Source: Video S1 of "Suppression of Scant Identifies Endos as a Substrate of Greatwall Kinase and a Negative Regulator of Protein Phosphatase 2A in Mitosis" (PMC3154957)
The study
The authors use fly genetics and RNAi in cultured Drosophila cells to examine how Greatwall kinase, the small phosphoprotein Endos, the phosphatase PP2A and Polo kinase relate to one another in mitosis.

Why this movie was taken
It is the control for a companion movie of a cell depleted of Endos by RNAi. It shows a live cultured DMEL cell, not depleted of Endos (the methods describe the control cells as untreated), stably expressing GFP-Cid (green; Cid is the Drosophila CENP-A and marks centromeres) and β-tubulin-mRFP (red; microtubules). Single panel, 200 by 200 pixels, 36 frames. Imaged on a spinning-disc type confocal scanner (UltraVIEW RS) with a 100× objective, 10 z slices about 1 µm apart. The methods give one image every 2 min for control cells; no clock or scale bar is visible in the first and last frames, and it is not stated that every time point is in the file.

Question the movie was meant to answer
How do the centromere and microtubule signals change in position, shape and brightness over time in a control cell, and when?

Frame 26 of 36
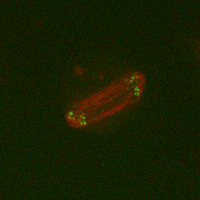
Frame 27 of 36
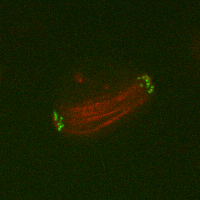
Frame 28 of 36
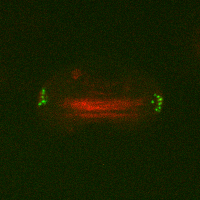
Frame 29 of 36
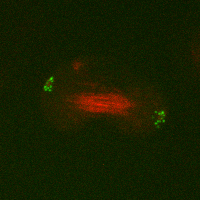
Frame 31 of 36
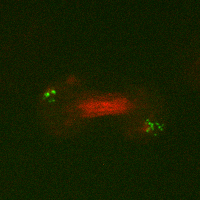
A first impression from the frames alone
Anaphase bundles bow toward the future notch just before it forms. Seen: in frame 27 the long interpolar bundles curve outward toward one side, with the outermost bundle distinct. In frame 28 a separate bundle still lies apart from the main band on that side, the cortex there indents, and in frame 29 the deeper notch is on that side. Established: peripheral and interpolar microtubules reaching the equatorial cortex are linked to furrow initiation in Drosophila. Inference: a buckled outer bundle could carry the furrow cue to one side first. The notes explain the bowing as compression but do not connect it to the furrow side.

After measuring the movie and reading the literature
Off-centre dividing spindle bows toward the later notch
In one dividing fly cell the spindle bends toward the side that later pinches most deeply, but it already lay closer to that side long before, so this single movie cannot show that the bend guides the pinch.

What could not be tested comes first. This is one cell. No other scorable cell exists in the companion movie (0 of 1 movies), there is no Rho or myosin marker, and no bundle was cut. Cause is therefore untested. The one timing test that could be run, whether the later deep-notch side indents before the other, came out undecided: in frame 28 both sides have become concave by similar amounts.

What is seen is real. During anaphase, in frame 27, the spindle bends toward the lower side of the cell by about 3 pixels, and its middle lies 7.8 pixels to that side of the line joining the separating centromere groups, against -0.7 one frame earlier. A separate bundle lies on that side in frame 28, and from frame 29 the lower notch is plainly the deeper. So bow and deeper notch share a side in 1 of 1 cells, which luck alone would give half the time. Two measurements temper this: a metaphase frame, 14, shows a bend of overlapping size, and the reverse bend after frame 28 is weak.

The bend is not special to the outer bundle; upper and lower edges bend together. More importantly, the spindle was already off-centre. In 14 of 14 frames from 12 to 25 it lay 32-39 pixels from the lower cortex and 50-56 from the upper. The later deep-notch side could thus be named well before any anaphase bow. The bow appears as the chromosomes come within about 9 pixels of the cell ends, which suggests, but does not prove, bending under confinement.

My preferred reading, about 0.6, is that the offset underlies both the nearness of the spindle and the deeper notch. It is an inference resting on work showing that microtubule contact activates Rho and gathers myosin at the fly cell cortex (PMC6398982; PMC4029619). The first paper even describes equatorial microtubules buckling at the cortex and forming separate bundles near the furrow. In this cell bow and offset point the same way, so a small added effect of the bow (0.10) cannot be excluded, and neither can chance.

The source paper prints the bowed frame as its 46-minute control panel, but a text search found no word on it, and Figures S2-S4 do not show this cell.

Verdict: the observation stands, in one cell. The idea that a buckled bundle signals one side first is not supported. Scoring offset, bow and notch side in many control cells, especially where offset and bow disagree, would decide.

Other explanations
(1) The bowed outer bundle carries the furrow cue to one side first. For: side matches in 1 of 1 cells; 10 px gap in frame 27; midzone still displaced 6 px in frame 28. Against: both sides indent by frame 28, both edges bow, offset came earlier. Cue itself untested. About 0.12.
(2) Early lower-cortex contraction or attachment shapes spindle and notch. For: lower convexity drops to 1.25-3.25 px in frame 27. Against: an ellipse of that size predicts about 3 px from elongation alone (my arithmetic), and contraction there should push the spindle away, not toward it. About 0.10.
(3) Notch side set independently (substrate adhesion, tilt in depth, intrinsic unilateral ring closure) and matching by luck, 1 in 2. Nothing here excludes it. About 0.17.
(4) Artefact of rotation or projection: two axes give the bow in frame 27; unlikely.

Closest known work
Nearest, opened by passages: PMC6398982. In Drosophila cells cortical sites contacted by microtubule plus-tips activate RhoA and gather myosin; equatorial astral microtubules often buckle at the cortex, become bundled 'midzone satellites' beside the contractile machinery, and most join the main midzone. Same: separate bundle near a furrowing cortex. Differs: those arrays are not a bowed spindle.
PMC4029619, opened by passages: spermatocyte peripheral bundles contact the equatorial cortex, then myosin, actin and anillin accumulate. Differs: cell type, no bow or side preference in passages read.
PMC3080273, searched inside: S2 anaphase B; no match for bend, buckle, bow or furrow. PMC1894651, opened by passages: furrow and midzone timing in Drosophila cells, no bow.
Abstracts only: PMC12013513 (unilateral furrow in C. elegans), PMC4949487 (adhesion and furrow asymmetry in HeLa), PMC7349700 and PMC9016623 (Dictyostelium).
Left as new: only that in one cell the bow, the prior offset and the deeper notch are on the same side.

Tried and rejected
Video S2 as a repeat: no scorable cell. Single-bundle bow: rejected because both edges bend. 'Lower side first': tested with each flank alone at four thresholds and not shown. My earlier statements that the bow is outside the whole baseline and that the spindle clearly bends back afterward were weakened by the sensitivity test (frame 14 overlaps; frames 29-31 reach 0). Centromere split in frame 24 failed and was dropped. Edge fits after frame 29 were too noisy to use.

